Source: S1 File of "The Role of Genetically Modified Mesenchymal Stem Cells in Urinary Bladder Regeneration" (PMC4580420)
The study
The authors replace part of the bladder of athymic nude female rats with a polymer (POC) scaffold seeded with human bone marrow mesenchymal stem cells. The cells over-express Cyr61, over-express Wnt5a, or have Cyr61 knocked down. Vessels, muscle, nerve, urothelium and bladder function are examined 4 or 10 weeks later.

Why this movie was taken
It is the sample video of capillaroscopy, the method used to evaluate the bladder microvasculature qualitatively in the live, isoflurane-anaesthetised animal. A handheld video capillaroscope (CapiScope HVCS) was used on the native dome at surgery and, before sacrifice, on native and regenerated tissue exposed by cutting the anterior bladder wall. The recording is a single greyscale view with no fluorescent marker described; it opens with a title card reading "Capillaroscopy". The cell group, the time after grafting, and whether native tissue is also in view are not stated. No scale bar or clock is given, and the frame interval is not stated.

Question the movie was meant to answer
What does the microvasculature of the bladder tissue look like in the living animal, and is there or is there not blood flow in it?

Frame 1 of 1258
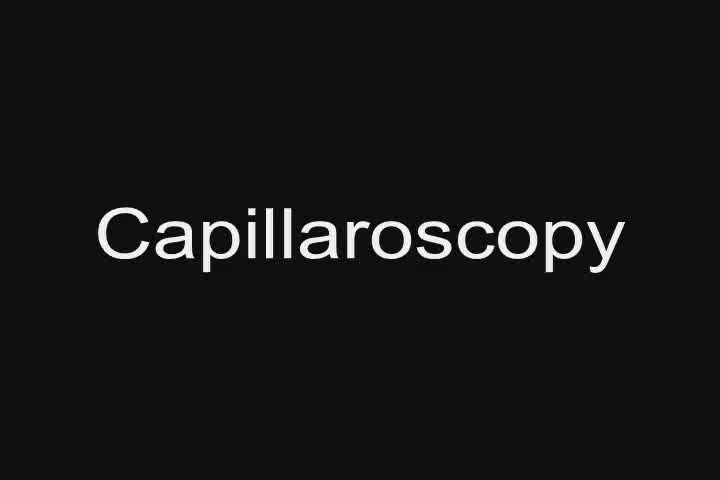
The system is the microcirculation of the rat bladder wall. Arterioles feed capillary networks beneath the urothelium and among the smooth muscle bundles, and venules drain them. Endothelial cells line these vessels, and mural cells (pericytes and smooth muscle) support them and adjust their calibre. Because the bladder stretches and folds as it fills and empties, its vessels must keep perfusing tissue that is repeatedly deformed.

A POC graft starts without vessels of its own, so its cells depend on diffusion until host vessels grow in and connect. Seeded mesenchymal stem cells probably help by secreting angiogenic signals. Cyr61, a matrix protein that binds integrins, is known from other work to promote angiogenesis, while Wnt5a can influence endothelial growth and vessel remodelling; the study changes these signals to see whether regeneration changes.

Capillaroscopy tests function as well as anatomy. Haemoglobin in red cells absorbs light, so blood-filled vessels should appear dark without any label, but only moving cells or plasma gaps would demonstrate flow; a dark vessel alone could hold stagnant blood.

The state of the circulation is still unknown, because this frame is only the title card and shows no tissue. Nor can we say which cell group, or whether native or regenerated wall, will follow.

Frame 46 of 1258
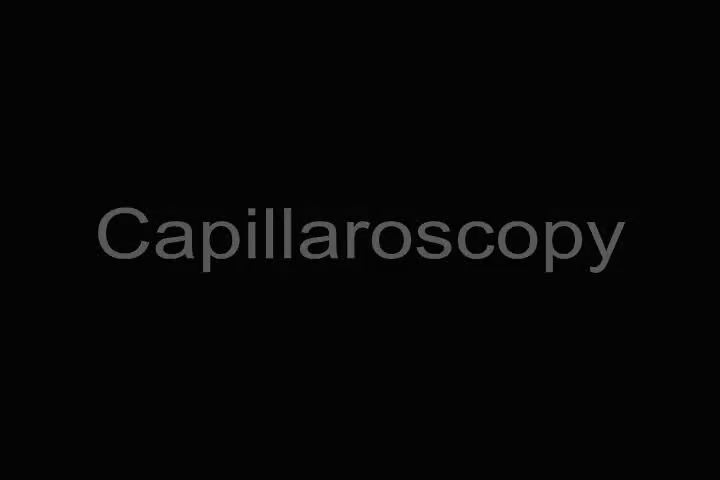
The bladder microcirculation has still not come into view: the title card is only fading out, so the darkening is an editing transition and says nothing about perfusion or blood content. Whether this wall carries flow remains open.

When tissue appears, the most telling evidence will be inside the vessels. In small vessels, red cells travel in single file or in clusters separated by plasma, so a perfused capillary should show a grainy column that shifts along its length from frame to frame, while a stalled one would keep the same pattern. The handheld probe and the animal's breathing can move the whole wall, so flow has to be judged relative to the vessel's own walls. Probe pressure could also slow or empty thin-walled capillaries and venules, so a pale or static vessel would not by itself prove that the tissue is poorly vascularised.

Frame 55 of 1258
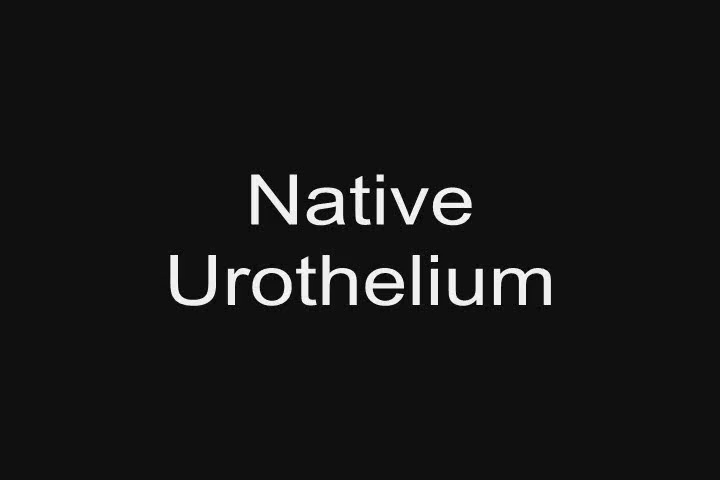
The native bladder lining is named as the first tissue to be examined, which settles one open point: the coming footage should show the animal's own wall, not regenerated graft. No vessel or blood is visible yet, because this is a second title card, and the cell group and time point remain unstated.

The label says urothelium, but that epithelium contains no blood vessels. Its cells are supplied from below, by a dense capillary plexus that in rodent bladder is known from other work to lie in the lamina propria, close against the epithelial base. Any vessels seen from the luminal side would therefore probably belong to this plexus and its feeding arterioles and draining venules, viewed through a thin, translucent epithelium. This established network would be the reference for what normal pattern and flow look like, should regenerated tissue follow.

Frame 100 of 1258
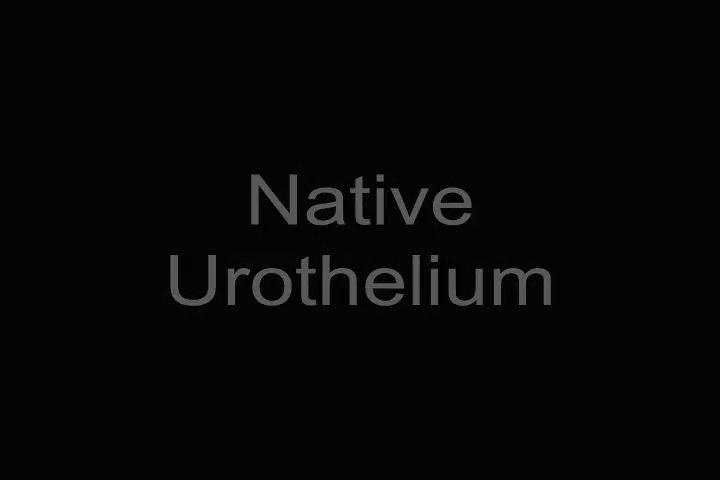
The native bladder's circulation is still out of view: only the label fades over this interval, so it gives no evidence about vessels or flow.

The state of the animal will matter when the lining appears. Cutting the bladder open releases its filling pressure, so the wall is probably slack, and capillaries that straighten when the bladder is full may look winding or crowded. In native tissue, tortuosity alone would therefore not mean abnormal or newly grown vessels. Isoflurane is also known from other work to relax vascular smooth muscle and lower arterial pressure, so vessel calibre and red-cell speed may differ from those in an awake rat. Both effects would also apply to regenerated tissue examined in the same way, although a stiffer graft might recoil less.

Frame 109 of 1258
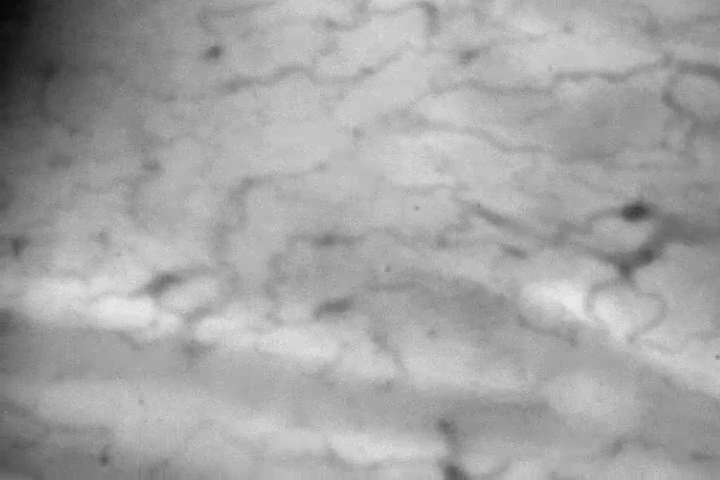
The native lining is supplied by a branching network of fine, winding vessels that are dark enough to be holding red cells. Many run roughly parallel and join through side branches, and at least one closes into a small loop, so blood could probably reach a patch of epithelium by more than one route. That fits the subepithelial capillary plexus anticipated earlier. The thin vessels feed or drain a few wider, darker segments, probably collecting venules; the short, dark spots may be vessels turning down toward deeper layers, where light crosses more blood, though small pools of escaped blood could look similar.

Broad pale and grey bands cross the wall, probably folds of slack mucosa, and vessels over them blur as they leave focus, so their faintness does not mean they are empty. Only one tissue frame is available: it shows blood-filled vessels, but not yet flow.

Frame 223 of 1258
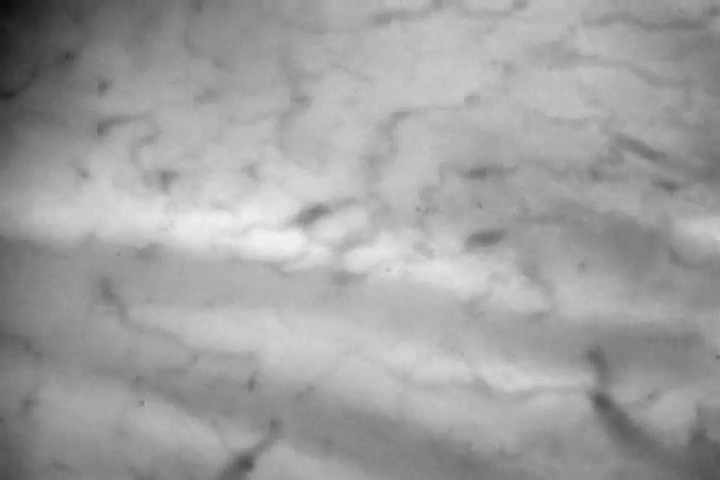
The native plexus keeps the same branching pattern and roughly the same calibres, with no sign of a vessel opening, closing or emptying. The wall slides as one piece, partly swings back and then moves further, so breathing or the hand-held probe is the likely cause rather than detrusor contraction, which would probably bring neighbouring vessels closer together.

The shift exposes more of the drainage hierarchy: a thin, winding vessel crosses the folded mucosa to meet a much wider, straighter trunk, and another broad vessel tapers into the tissue nearby. These are probably collecting venules, although arterioles cannot be excluded without flow direction. The short, dark segments keep their shape and position relative to adjoining vessels, making passing red-cell clusters unlikely; fixed bends or deeper connections fit better, but stationary blood remains possible.

Blood-filled vessels therefore persist, but red-cell movement cannot be followed between these widely spaced frames, leaving flow unresolved.

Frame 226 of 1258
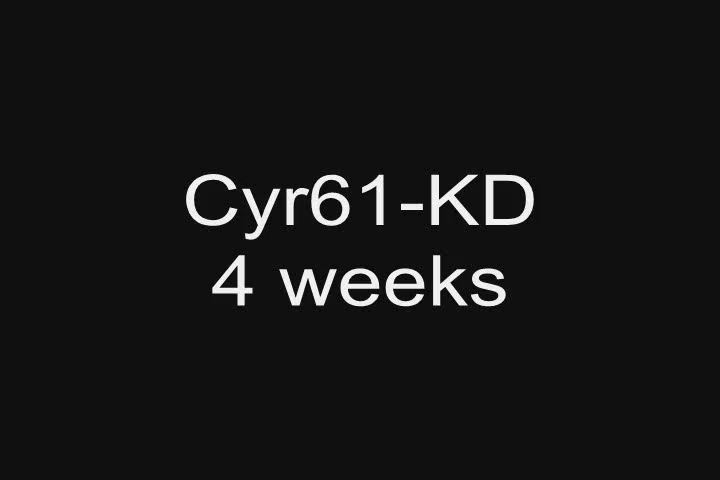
The system to be examined next is a bladder four weeks after grafting with mesenchymal stem cells in which Cyr61 was knocked down, so the cell group and time point are now named. The native recording has been cut off by this title card, so the vessels' disappearance is an edit, not a loss of perfusion. Regenerated wall will probably follow, although the card does not name the tissue.

Cyr61 is known from other work to bind endothelial integrins such as αvβ3, supporting adhesion, migration and sprouting. With less of it from the seeded cells, host vessels might invade the graft more slowly or sparsely. The knockdown affects only those human cells, however: rat endothelium, fibroblasts and muscle can still make their own Cyr61, and hypoxic tissue can release VEGF. Vessel growth may therefore be weakened without being abolished. At four weeks, vessels might still be remodelling, with uneven calibre and incomplete mural-cell cover. Neither their presence nor their flow is visible yet.

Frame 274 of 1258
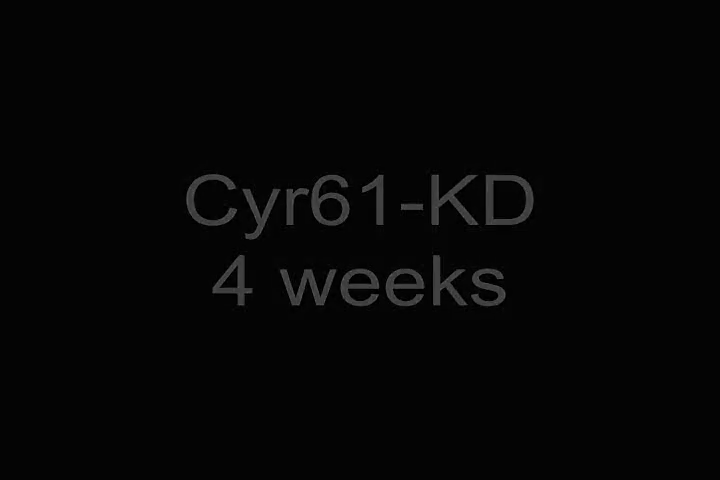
The Cyr61-knockdown bladder is still out of view: only its label fades over this interval, so nothing is learned about its vessels or their flow.

When the four-week wall appears, the comparison with the native plexus will be most useful at the level of network organisation. A mature bed grades from fine capillaries into wider collecting vessels, as the native lining did, because sustained flow is known from other work to enlarge well-used branches while poorly used ones regress. A regenerating bed that has not finished this pruning would probably show irregular calibres, blind ends or little hierarchy. Sparse vessels would be harder to interpret: they could reflect weaker ingrowth with less Cyr61 from the seeded cells, but also scar collagen or remaining POC hiding deeper vessels by scattering light. One knockdown recording, without a matched control graft, could not separate these causes.

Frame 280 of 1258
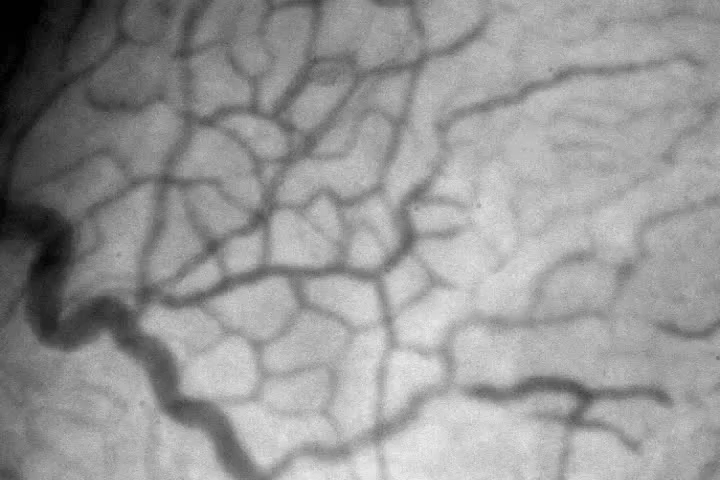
The bladder four weeks after Cyr61-knockdown grafting contains a connected, blood-filled network, so if this is regenerated wall, as is likely but not stated, the knockdown did not prevent vessels from forming. Fine vessels join into closed polygonal meshes, and these meet intermediate branches that run toward a much wider, winding trunk, probably a vein. The bed therefore already has a hierarchy, which argues against a wholly unpruned plexus.

Such meshes could arise when sprouts meet and fuse, or when existing vessels split; either would give blood alternative routes. Vessels are unevenly distributed, though: beyond the mesh they become sparse and faint, and a few dark branches seem to stop abruptly. Those may be blind ends, or vessels diving out of focus. The trunk's bends could reflect remodelling or merely slack wall.

The meshes look more open than the native plexus, but unknown magnification prevents a density comparison. Flow is still unproven.

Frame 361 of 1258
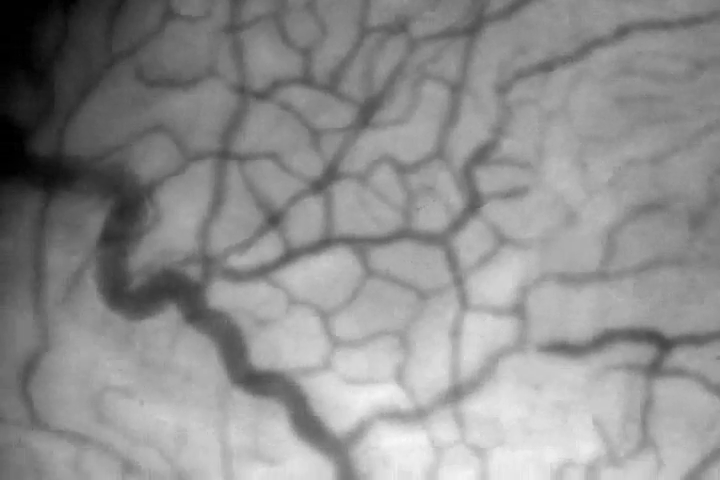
The vascular bed keeps its organisation over this interval: the closed meshes, their junctions and the winding trunk retain their shapes and roughly their calibres, with no vessel visibly filling, emptying or constricting. The wall drifts as a unit, partly returns and then moves further, as in the native recording, which fits breathing or probe movement better than local muscle contraction.

The drift brings more of the network into view. A broad tributary clearly joins the trunk, supporting a collecting role, probably venous. Part of the dark branching vessel that seemed to stop continues into fine vessels farther down, so not all those apparent ends were blind. Its opposite end and two short side twigs still fade out in the same places, and could be unfinished sprouts or vessels diving deeper.

The trunk's bends persist as it moves, so they are not brief distortions. The vessels stay evenly dark, without plasma gaps to track. Red cells packed together could look uniform whether moving or stalled, so flow remains unproven.

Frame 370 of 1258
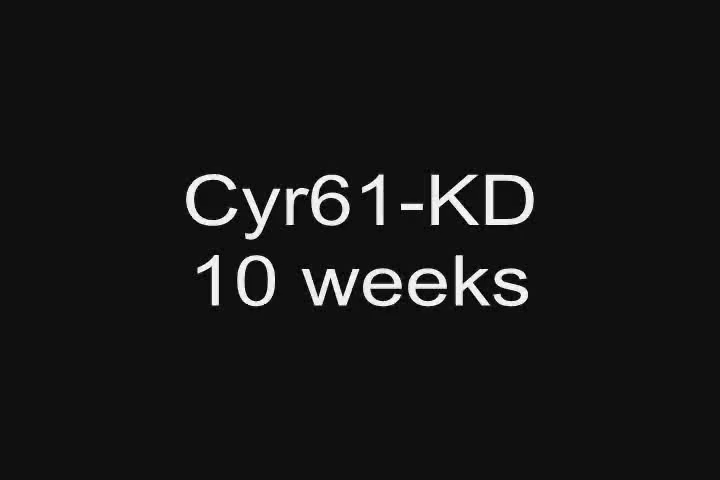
The next system is a Cyr61-knockdown bladder at ten weeks, named by a title card. The four-week network stayed blood-filled and unchanged in pattern while its wall slid as a unit, right up to the cut, so its disappearance is an edit and its flow remains unproven.

Six more weeks would give a regenerating bed time to mature. Endothelial cells under steady flow are known from other work to recruit pericytes and smooth muscle through PDGF-B, which stabilises the vessels, while poorly perfused branches regress. Fewer abrupt ends and a clearer grading of calibres would therefore fit maturation, whereas persistent sparse areas could mean that ingrowth stayed limited, or that scar hides deeper vessels.

Because the bladder is opened just before sacrifice, the ten-week wall almost certainly belongs to another rat. Any difference could therefore reflect the animal or the region sampled as well as time.

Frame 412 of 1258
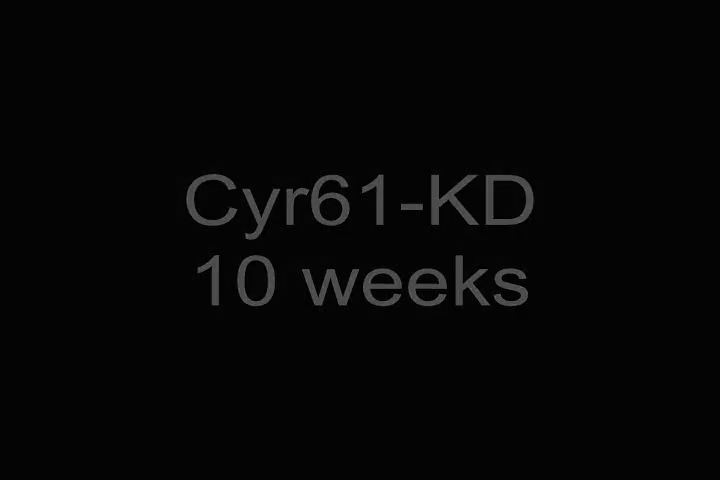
The ten-week Cyr61-knockdown bladder has not yet come into view: only its label fades over this interval, so nothing is learned about its vessels or their flow.

When its wall appears, a lower vessel density would not by itself mean that regeneration had failed. In healing tissue generally, hypoxia drives an early excess of capillaries through VEGF. Once perfusion relieves that hypoxia, the signal falls and surplus vessels regress, so the bed comes to match what the tissue consumes. A wall rich in smooth muscle would probably retain a dense supply, whereas collagenous scar would need less. The seeded human cells may also have dwindled by ten weeks, in which case any remaining effect of the knockdown would reflect how it shaped early ingrowth more than current signalling.

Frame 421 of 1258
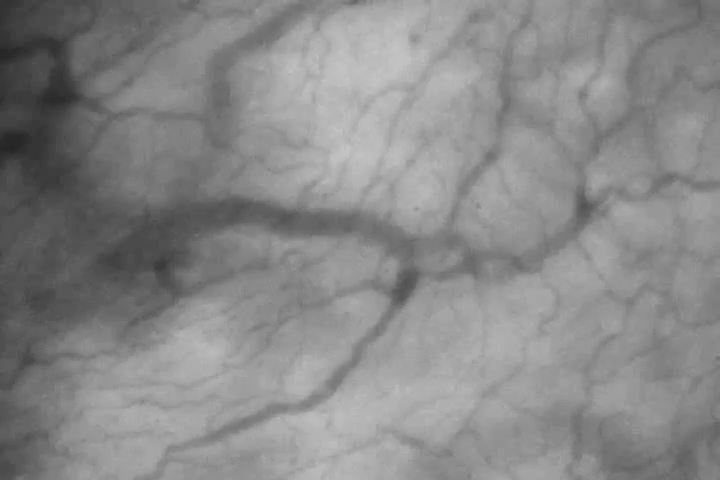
The ten-week Cyr61-knockdown bladder has a blood-filled, clearly graded vascular tree: fine, winding vessels join intermediate branches, and several of these converge on one broad trunk. Fine vessels occupy most of the tissue between the larger ones, without the large sparse areas seen at four weeks. If this is regenerated wall, which the title does not say, reduced Cyr61 in the seeded cells did not prevent an extensive bed from forming. The smooth tapering from trunk to branches would fit flow-driven maturation, but another animal or site could look the same.

The trunk is probably a collecting vein, given its width and its joining tributaries, although an artery cannot be excluded without flow direction. At one end it broadens into a diffuse dark patch, most likely because it descends into deeper wall and blurs; pooled blood or shadow in a fold is also possible. A second wide vessel fades similarly, so its end need not be blind. One tissue frame cannot show whether red cells are moving.

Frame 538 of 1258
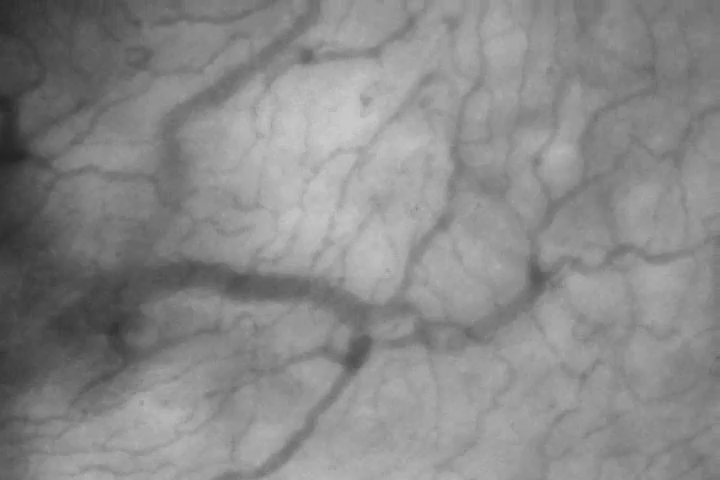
The ten-week bed keeps its architecture: trunk, tributaries and fine meshes hold their pattern and roughly their calibres as the wall drifts steadily in one direction. Without an obvious swing back, a sliding probe or slowly settling tissue is more likely than breathing, and the preserved spacing argues against a detrusor contraction.

Where tributaries meet the trunk, small pale islands persist between joining channels, so they are not passing plasma gaps. They could be tissue pillars left by vessel splitting (intussusception, known from other remodelling beds), or simply vessels crossing at different depths. The darker stretches of the trunk and of the lower tributary's mouth also stay put relative to the walls, which fits overlap or greater blood depth better than moving red-cell clusters.

The drift exposes more of the second wide vessel and a narrower branch ending in a dark spot beside it, probably where it dives. Flow remains unproven: the columns are too uniform to track.

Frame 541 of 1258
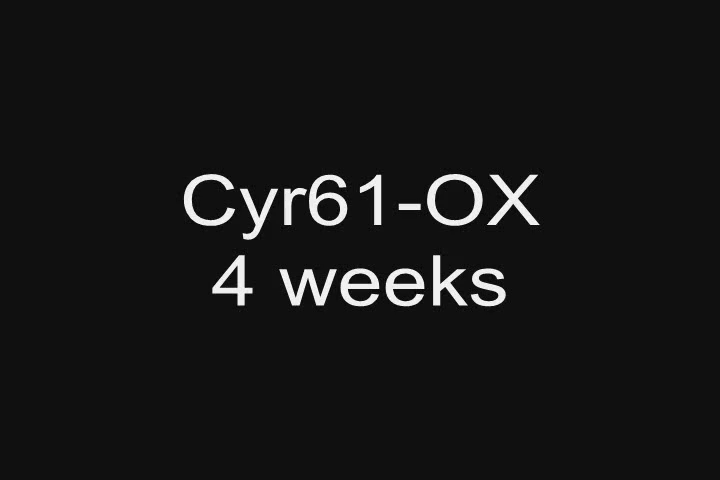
The next system is a bladder four weeks after grafting with mesenchymal stem cells that over-express Cyr61, the opposite manipulation from the last two recordings. The ten-week knockdown bed was still blood-filled at the cut to this title card, so its vessels disappear through editing, not lost perfusion.

Secreted Cyr61 binds heparan sulphate and is largely held in the matrix, so extra protein would probably act near the seeded cells, giving invading rat endothelium more integrin-binding sites. Ingrowth could then be faster or denser than in the four-week knockdown bed, the closest comparison in time. Denser would not necessarily mean better perfused, since a strongly stimulated bed can contain winding, poorly drained vessels. In healing skin, Cyr61 is also known to drive fibroblasts into senescence and limit fibrosis; less scar could make deeper vessels easier to see without any increase in number. No vessels are visible yet.

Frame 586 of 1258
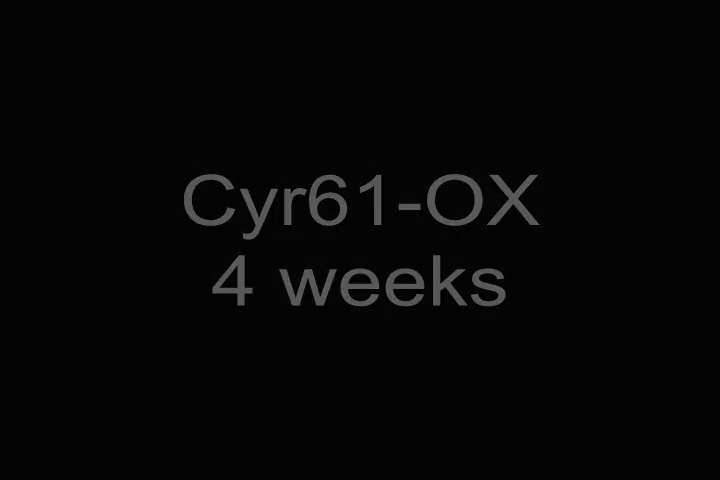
The bladder four weeks after grafting with Cyr61-over-expressing cells remains out of view: only its label fades over this interval, so nothing is learned about its vessels or their flow.

Human Cyr61 would have to act across species here, on the integrins of rat endothelium; this is plausible because both protein and receptors are well conserved among mammals. It may also work indirectly, since in cultured fibroblasts Cyr61 is known to raise VEGF expression. VEGF promotes sprouting but also loosens endothelial junctions. If that happened in this wall, plasma could leak out, leaving packed red cells that move slowly and make vessels wide and evenly dark. A darker bed would therefore not necessarily be better perfused. Closed meshes draining into graded collecting vessels would be stronger evidence of a working circuit, though only red-cell movement would prove flow.

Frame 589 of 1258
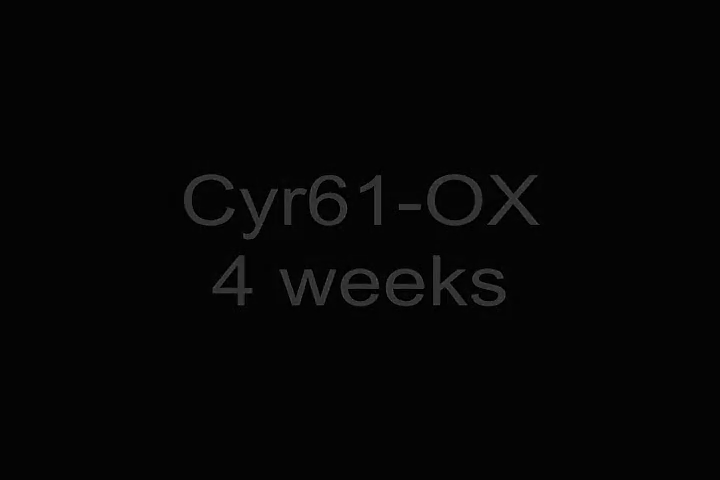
The wall four weeks after grafting with Cyr61-over-expressing cells is still hidden, because only the label has faded a little further, so its vessels and flow remain unknown.

How much extra Cyr61 this wall receives depends on how many human cells survive. Athymic rats lack the T cells that would normally reject them, but they keep natural killer cells and macrophages, so the seeded population could still shrink before four weeks. Macrophages drawn to the POC are also known from work on other implants to release VEGF and help sprouts join. Some ingrowth would therefore probably occur in any graft, and a rich bed here could not be credited to Cyr61 alone.

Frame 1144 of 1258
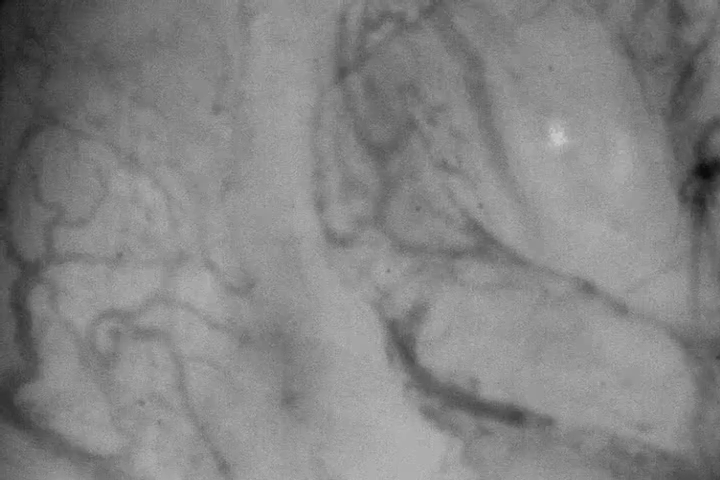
Three more bladder walls pass before this one, and the labels between them place the present view in a bladder ten weeks after grafting with Wnt5a-over-expressing cells.

The four-week Cyr61-over-expressing wall carries a wide trunk, dense coiled tufts and hairpin-like loops, set against pale tissue with few visible vessels. This is unlike the flat polygonal mesh of the four-week knockdown. The coils could be over-stimulated growth, since VEGF elsewhere drives glomerulus-like vessel tufts (PMC3484269), but capillaries folded up in slack mucosa could look alike. The ten-week Cyr61-over-expressing wall holds two wide vessels, one winding and one blurred and probably deeper, with fine, open branches around and across them. The four-week Wnt5a-over-expressing wall has slender, angular branches and some dark spots, probably where vessels dive. In all three, the vessels stay blood-filled and keep their layout as the wall drifts, and no blood pattern is seen travelling along them.

The ten-week Wnt5a wall has fine closed loops and a tight curl beside a pale band, probably a mucosal fold, with some joining a wider edge vessel. Across the fold, several branches converge on one long vessel, while broad areas show few capillaries. One dark, wide vessel starts abruptly, so it may dive or end blindly. In ischaemic retina, Wnt5a drives endothelial proliferation and hypersprouting (PMC5431199), but this single view cannot credit the pattern to Wnt5a or show flow.

